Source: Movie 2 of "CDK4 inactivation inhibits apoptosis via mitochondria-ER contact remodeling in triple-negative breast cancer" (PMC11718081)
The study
The authors remove CDK4 from human MDA-MB-231 breast cancer cells with CRISPR, or inhibit it with drugs, and test what this does to growth, cell death, mitochondria, calcium signalling and metabolism.

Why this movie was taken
It is part of the description of mitochondrial shape and dynamics in living cells. It shows CDK4-knockout cells; Movie 1 is the matching wild-type film. No drug treatment is mentioned. Imaging is label-free, on a Nanolive 3D Cell Explorer-fluo microscope, so there is no fluorescent marker; grey levels reflect refractive index (brighter is optically denser). Single panel, no printed clock, labels or scale bar. The supplement states 45 frames, one every 2 min, but this file has 90 frames, and a related figure gives times of 0, 90 and 180 s, so the true timing is uncertain.

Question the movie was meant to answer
What do the mitochondria look like in living cells without CDK4, and does their shape or arrangement change over time?

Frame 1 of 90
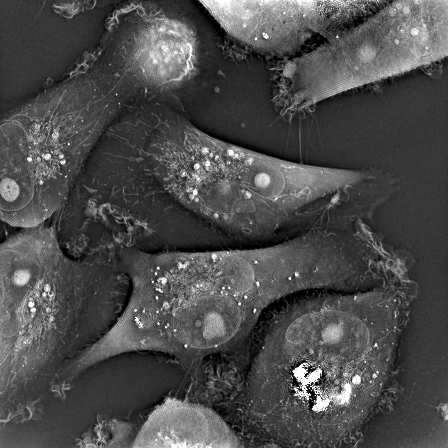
These are MDA-MB-231 breast cancer cells without CDK4, the kinase that, with cyclin D, phosphorylates RB to push cells through G1. Their mitochondria normally form a changing network: mitofusins and OPA1 fuse them, DRP1 divides them, and microtubule motors spread them from the cell centre. Other work also links CDK4/6 to mitochondrial metabolism (PMC7866416), so the film asks whether mitochondria lacking CDK4 keep their shape and keep remodelling.

At this moment most cells are spread and interphase-like, with intact nuclear envelopes around large, dense nucleoli; one dense, rounded cell with a folded surface sits at the tip of the upper-left cell's arm. Fine threads, most likely mitochondria, crowd beside the nuclei, and in the spindle-shaped cell and its upper-left neighbour longer ones reach into the thin cytoplasm. Without a marker, thin threads near the edge could also be membrane folds or fibres. The round, very dense bodies among them are probably lipid droplets, perhaps with some lysosomes. Several cells show two nuclear outlines, suggesting lobed or paired nuclei. Curled ruffles and fine retraction fibres at the margins indicate active, adherent cells, while one cell holds a large, very dense perinuclear deposit of unknown nature.

The network thus starts clustered around the nucleus but still filamentous; one frame cannot show its dynamics, nor, without the wild-type film, any effect of CDK4 loss.

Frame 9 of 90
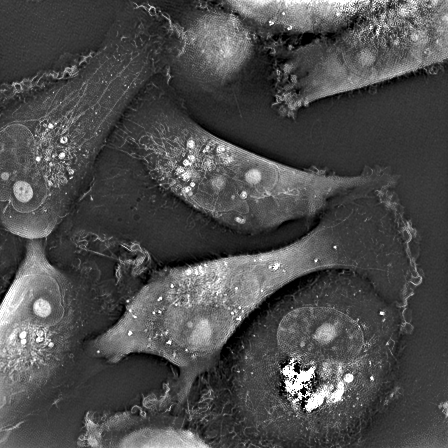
The cells are remodelling their shape and adhesions while their mitochondria stay largely filamentous. The central cell polarises: its long rear tail first persists, then gives way and shortens to a blunt stump, and the other prong on that side pulls in soon after, leaving curled membrane outside. Its opposite end flattens into a broad, thin lamella edged by a ruffle. This probably reflects actomyosin contraction and adhesion release at the rear, with actin polymerisation at the front.

As this cell's body narrows and looks optically denser, probably because it thickens, its mitochondria and dense bodies crowd closer together and single threads become harder to resolve, so this is not evidence of fission. In the spindle-shaped cell, threads still fan from the perinuclear cluster into the thin end. The upper-left cell shows long, parallel threads along its axis, perhaps mitochondria on microtubules, though some could be actin bundles. No cell shows wholesale fragmentation, but individual fusion or fission cannot be followed at this sampling.

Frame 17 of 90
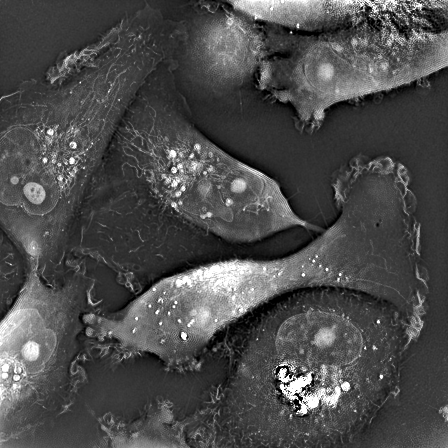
The spindle-shaped cell is letting go at its tail, and its mitochondria rearrange with it. The tapering tail beside the central cell's lamella holds at first, then collapses late in the interval to a thin retraction fibre, as its body becomes blunter and its nuclear region shifts away; actomyosin pulling on failing adhesions probably drives this. The small group of mitochondria on the tail side of the nucleus, stretched along the axis until then, bunches into curled loops. That suggests slack and buckling as the cytoplasm shortens, not fission, since the threads stay long. At the opposite end, wavy filaments still fan into the thin cytoplasm.

In the upper-left cell the straight parallel threads become fewer and more sinuous, which favours mitochondria over actin bundles for many of them.

The central cell pushes its ruffled lamella into the space beside the withdrawing tail, while a brief broad foot at its rear spreads and then retracts. Its perinuclear region grows denser, so its network remains unreadable.

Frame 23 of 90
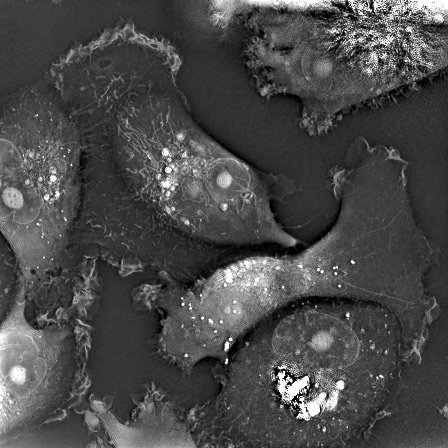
The spindle-shaped cell now shows a broad front as its upper-left neighbour lets go. That neighbour's long arm holds briefly, then withdraws quickly, exposing a wide ruffled lamella that appears continuous with the spindle cell. Its "thin end" in earlier notes was therefore probably part of a larger lamella, partly hidden beneath the arm. Failing adhesions under actomyosin tension could explain the withdrawal.

The long parallel threads leave with the arm, and the neighbour's mitochondria now look short and crowded beside its nucleus; compaction or tilting out of focus could explain this without fission. In the spindle cell, mitochondria still fan forward from the perinuclear cluster as long, wavy threads. Short threads farther out in the lamella could be mitochondria or membrane folds. The tail-side loops tighten into a compact tangle, consistent with coiling, though not proof of it.

The central cell draws in its rear, then spreads a ruffled edge there while its opposite ruffle shrinks, suggesting weakened polarity. Its network remains unresolved.

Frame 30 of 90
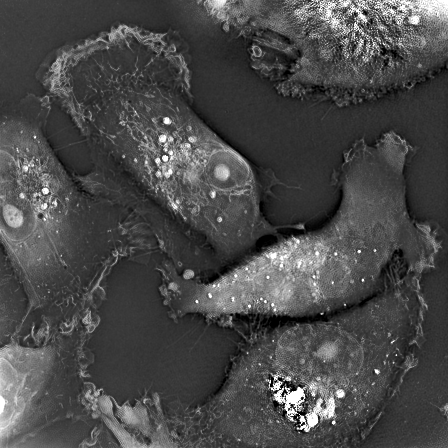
The spindle-shaped cell consolidates into a more elongated, front-led form, and its mitochondria stay filamentous throughout. Its broad side lamella gradually narrows, opening a gap beside the left neighbour, while the ruffled front persists and thickens, probably through continued actin assembly there. Long, wavy mitochondria still run forward from the perinuclear cluster. The tail-side tangle opens into longer threads curving beneath the nucleus as the rear becomes blunter; such quick reopening supports coiling over fission, though refocusing could contribute. Individual fusion events remain unresolved.

The central cell draws its rounded rear into a taper, briefly spreads a ruffled foot there, then largely withdraws it. Its long side prong persists before retracting quickly, probably as adhesions fail under actomyosin tension. The deposit-bearing cell's edge advances into the vacated space, while fine fibres span the gap opening between the two. The central cell's mitochondrial network stays unreadable in its thick, dense body.

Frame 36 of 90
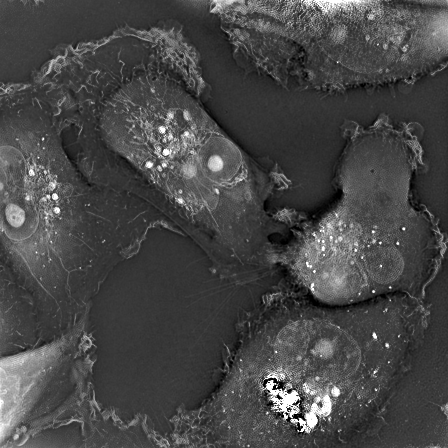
The central cell completes a long rear retraction. Its tapered tail withdraws step by step toward the ruffled front until the body is short and rounded, leaving fine retraction fibres across the vacated gap; actomyosin contraction against adhesions that release one after another would explain this. Meanwhile its side margin spreads over the deposit-bearing cell's edge, and two nuclear outlines become clear, suggesting paired or deeply lobed nuclei. Its granules gather beside them, but its mitochondria remain unreadable.

In the spindle-shaped cell, mitochondria still fan forward as long threads, yet they now end near a sharper boundary between thick body and thin lamella. The curled, short threads beyond it are therefore more likely membrane folds. Behind the nucleus, the threads gather into a tight crescent again, while one long, straight filament points rearward. This repeated opening and bunching suggests mobile, flexible mitochondria rather than lasting fragmentation.

The left neighbour pushes out a new ruffled lamella, and long, thin, bent filaments, possibly mitochondria, run through its rear cytoplasm.

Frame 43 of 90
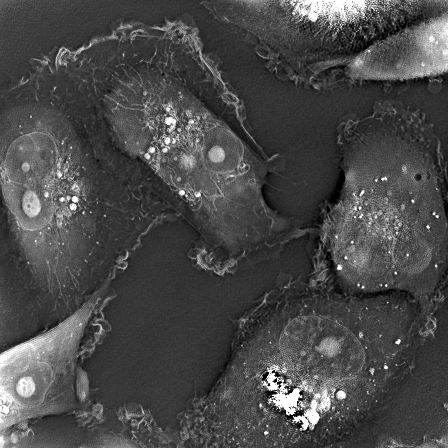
The central cell respreads after its long retraction. Its front first narrows to a point and nearly loses its ruffle, then ruffles return on both flanks and it widens into a broad lamella, probably as renewed actin assembly outpaces contraction. A gap spanned by short fibres opens briefly against the deposit-bearing cell, then closes. The central cell's body looks less dense and its bright granules spread out, consistent with flattening. Even so, only a fine granular mesh and a few threads between the nuclei appear, so whether its mitochondria are short or merely unresolved stays open. A small, optically thin vacuole in its front looks larger by the end, perhaps a macropinosome.

The spindle-shaped cell extends its ruffled lamella back along its flank, and a ruffled foot appears beside its rear. Its mitochondria remain long: they fan toward the front, while the crescent behind the nucleus loosens into a loop and bent threads reaching rearward. This second reopening strengthens the case for reversible bunching rather than lasting fragmentation, though single fusion or fission events remain unresolved.

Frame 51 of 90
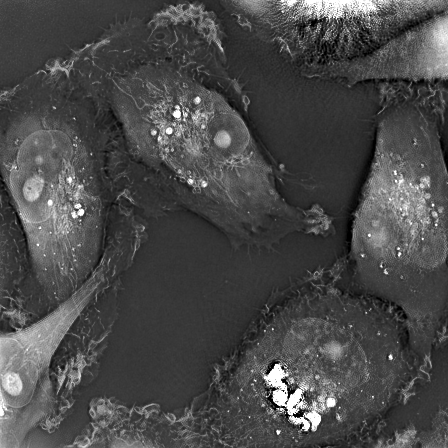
The central cell migrates away from the spindle-shaped cell, and their contact thins to a tether. The spindle cell's rear tip is first drawn into a strand against the departing neighbour; the strand narrows to a fine fibre, hard to follow beside the thick neighbour, while a ruffled foot forms at the tip. Tension on a few remaining adhesions, followed by local actin assembly, could explain this sequence. The spindle cell's side ruffles largely withdraw, leaving a tapered rear and ruffles concentrated at the front.

Its mitochondria again regroup: fewer long threads fan forward, the perinuclear mesh looks denser, and the rear loop gathers into a tuft of curled threads behind the nucleus. In the left neighbour, threads now run nearly parallel from beside the nucleus toward the rear as its body narrows, consistent with alignment along microtubules.

The central cell narrows and its granules collect in front of its nuclei amid a mesh of short, curly profiles, perhaps mitochondria, though stacking in a thicker body could hide longer ones. Its vacuole dwindles to a faint spot rather than continuing to enlarge, which fits a shrinking macropinosome.

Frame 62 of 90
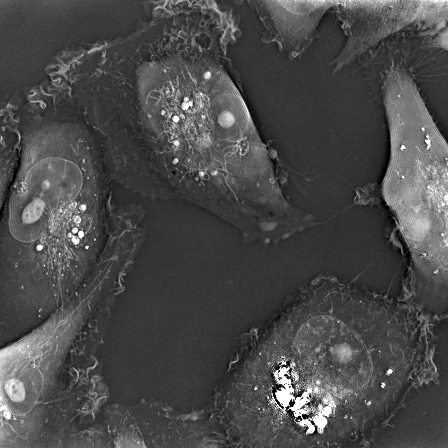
The spindle-shaped cell gathers its mitochondria toward the nucleus while still keeping some long. Its forward fan shortens into a mesh of curled threads and small loops, one nearly closed, as its thick body sharpens against the lamella. The tuft behind the nucleus winds into a compact knot, yet a long, wavy thread still runs rearward. Coiling of flexible mitochondria is the likeliest reading; ring-shaped mitochondria, known from stressed cells, cannot be excluded.

Below the left neighbour, another cell broadens its leading arm alongside that neighbour, and long, nearly parallel threads, probably mitochondria drawn out along microtubules, become clear along much of the thin arm. In the left neighbour, the nuclei shift rearward, and mitochondria still fan from the perinuclear cluster toward the rear.

The spindle cell's ruffled rear foot flattens into a small fan, still tethered by a fine fibre to the departing central cell. The central cell ruffles beside this tether, while its tail beside the deposit-bearing cell stretches, then withdraws late as the front tapers abruptly. Actomyosin contraction probably drives this. Bright granules scatter forward; its network stays unreadable.

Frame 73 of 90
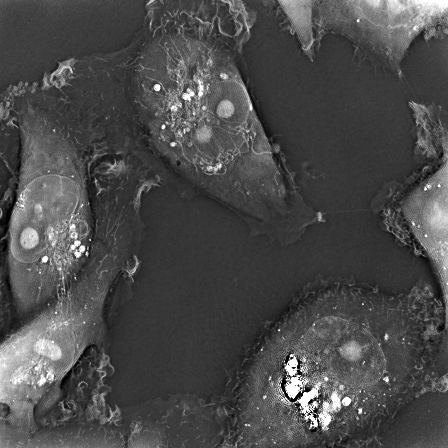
The spindle-shaped cell reopens its mitochondrial network. Its forward fan lengthens early in the interval into long threads reaching toward the ruffled front, and the compact knot behind the nucleus loosens into long, curved filaments along the rear. The knot's recovery as continuous threads favours coiling over ring-shaped fragments, although small curls remain around granules at the rear edge of the perinuclear cluster. A vacuole near the front appears and fades within the interval, perhaps another macropinosome.

The cell's rear foot spreads into a thin lamella, yet the tether to the central cell holds. The central cell first pulls its tapered front back over retraction fibres and becomes smooth and pointed at the tether, then forms new ruffles at both places. This suggests contraction followed by local actin assembly; its mitochondria stay unreadable as it leaves the field.

The cell below the left neighbour moves its nucleus into its leading arm, which broadens into a lamella between its neighbours, while its rear edge pulls in late. The threads in the arm look fewer and shorter by the end, which could be real withdrawal or a change in focus as the arm reshapes.

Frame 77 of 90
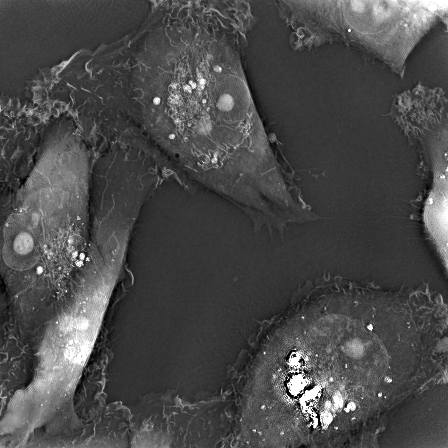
The cell below the left neighbour squeezes forward between its neighbours. Its nucleus and granules keep moving into the leading arm while its rear and flank are abruptly drawn in, leaving curled membrane and fibres behind, and its broad body becomes a narrow, dense column. Actomyosin contraction with adhesion release probably drives this. The thickened body hides its mitochondria, but a few long, wavy threads, probably mitochondria, stay visible in the thinner arm, one bent like a hairpin by the end.

The left neighbour abruptly shortens its front, while ruffles, perhaps another cell's, pile up beside and beyond it. Its rearward mitochondrial column holds at first, then shortens and splays around the perinuclear cluster. In the spindle-shaped cell, the forward fan becomes curlier and a little sparser, but several wavy threads still reach toward the front and curved ones persist behind the nucleus, so the reopened network largely holds.

The central cell withdraws its ruffles at the tether and rounds its flank, yet a fine fibre still spans the widening gap.

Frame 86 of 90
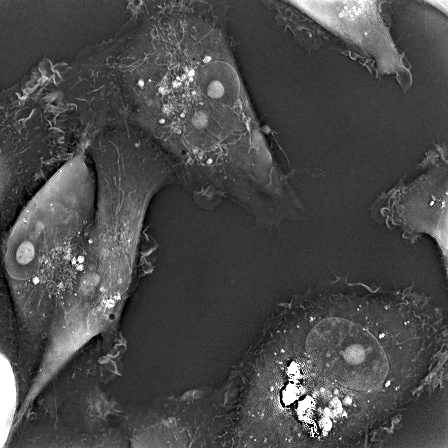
The cell squeezing between its neighbours brings its nucleus and granules forward while its rear drains into a long, thin tail, as expected if actomyosin contraction drives the body ahead of a still-attached rear. As the front part widens and loses density, probably by flattening, its mitochondria come into view: many long, wavy threads run along the arm, and curled ones surround the nucleus. The dense column had therefore hidden a filamentous network, which warns against reading other thick cells as fragmented. A small vacuole appears beside its granules at the end. A very dense, rounded cell enters the field beside the tail; whether it is dividing, dying or merely detached cannot be told.

The left neighbour draws its front into a point amid ruffled membrane that may be another cell's, while its mitochondria stay in a compact perinuclear mesh with fine threads rearward.

In the spindle-shaped cell, the forward fan fills out into a broad spray of wavy threads and two nuclear outlines are clear. Its rear foot ruffles briefly, then flattens. The tether to the central cell fades from view late in the interval, and that cell spreads a ruffled lobe into the gap, suggesting release followed by new protrusion.

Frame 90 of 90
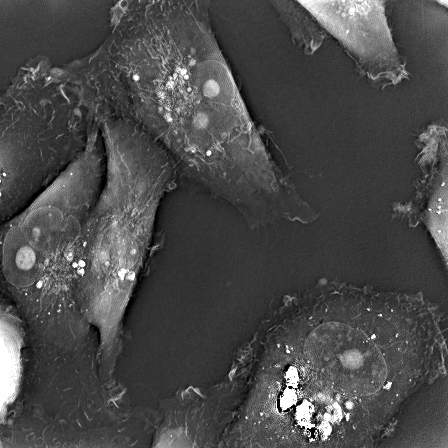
The squeezing cell releases its rear and regroups its mitochondria. Its long tail beside the very dense rounded cell holds, then vanishes within one frame step, while a neighbouring ruffled prong lengthens into a new, narrower tail, probably because actomyosin tension broke the old adhesions. As its front narrows and its body thickens, the long threads in its arm crowd into a denser array, again consistent with bunching. Its vacuole disappears early, so it was transient.

In the left neighbour, the compact mesh opens into threads radiating rearward, and a lobed nuclear outline becomes clear as its body flattens. The ruffles beyond its front probably belong to a granule-bearing cell now visible at the left edge. The spindle-shaped cell keeps a broad, wavy fan.

Where resolvable, these CDK4-knockout mitochondria end largely filamentous, repeatedly rearranged but not progressively fragmented; CDK4's effect requires the wild-type film.

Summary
These CDK4-knockout cells stay mostly adherent and motile, and their mitochondria are repeatedly rearranged as the cells change shape. Ruffling fronts, probably built by actin, and abrupt rear retractions, probably pulled by actomyosin, drive the movement. Mitochondria start clustered beside the nuclei with long threads reaching outward (frame 1). In the spindle-shaped cell, the rear threads coil by frame 23, reopen by 30, bunch again by 36 and loosen by 43. Its forward fan thins by 51, shortens to a curly mesh around 57–62, is long again by about 65 and stays broad, if sometimes curlier, to frame 90. The central cell retracts by frame 36, respreads by 43 and leaves its neighbour, trailing a fine tether until about frame 83; its network stays mostly unreadable. Another cell extends an arm holding long, parallel threads (frames 52–62), squeezes between its neighbours as a dense column (75–79), and shows long threads again as it flattens (86). The file's timing is uncertain: its 90 frames are all distinct, covering 88 min if they represent the stated 45 two-minute steps, or about 3 h at 2 min each.

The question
Partly. Where the cells are thin enough to read, the mitochondria look like long, wavy threads fanning from a perinuclear cluster (frames 1, 23, 43, 73, 90) or running parallel along an arm (52–62). Their arrangement changes repeatedly, from fans to coils or tight meshes and back (frames 36–43 and 51–68), with no lasting or progressive fragmentation. Thick cells hide their networks: the squeezing cell's dense body was unreadable at frame 77, with only a few threads in its arm, but showed many long threads at 86. Individual fusion or fission events cannot be followed, and without a marker some threads may be membrane folds or fibres. In the matching wild-type film, the one well-spread cell shows mostly dots and short rods, without comparable long fans, while several other cells are too rounded or dense to read. That fits longer mitochondria without CDK4, but it is essentially one wild-type cell, its dots may be other organelles, and the two fields differ in spreading and density. Whether CDK4 loss changes length, branching or dynamics needs marked mitochondria and measurements in many cells.

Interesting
1. Several cells show paired or lobed nuclear outlines (spindle-shaped cell, frame 86; left neighbour, frame 90). The well-spread wild-type cell also has two nuclear outlines, so this need not come from CDK4 loss; failed cytokinesis or ordinary nuclear irregularity in this cancer line could explain it. I am fairly sure of the outlines but not of the cause. Lamin and DNA staining, with counts in wild-type, knockout and CDK4-rescued cells, would test it.

2. Mitochondrial bunching and reopening often accompany cell shortening and spreading. The clearest case is the spindle cell's tail collapse, when rear threads buckle into zigzags within a few frames (15–17). Mechanical slack or microtubule transport could link them; the association is moderately convincing, the mechanism a guess. Label mitochondria and microtubules, then compare blebbistatin with mild nocodazole.

3. One cell keeps a very dense perinuclear deposit throughout, which loosens from a clump (frame 1) into a longer chain of bodies (frames 73, 90), while the cell stays broadly in place. Its density exceeds the display range, so its inner structure cannot be read. It could be lipid, undigested lysosomal material or swallowed debris. Its persistence is clear, its identity unknown, and it is a single cell. BODIPY and LAMP1 labelling with correlative electron microscopy would identify it.

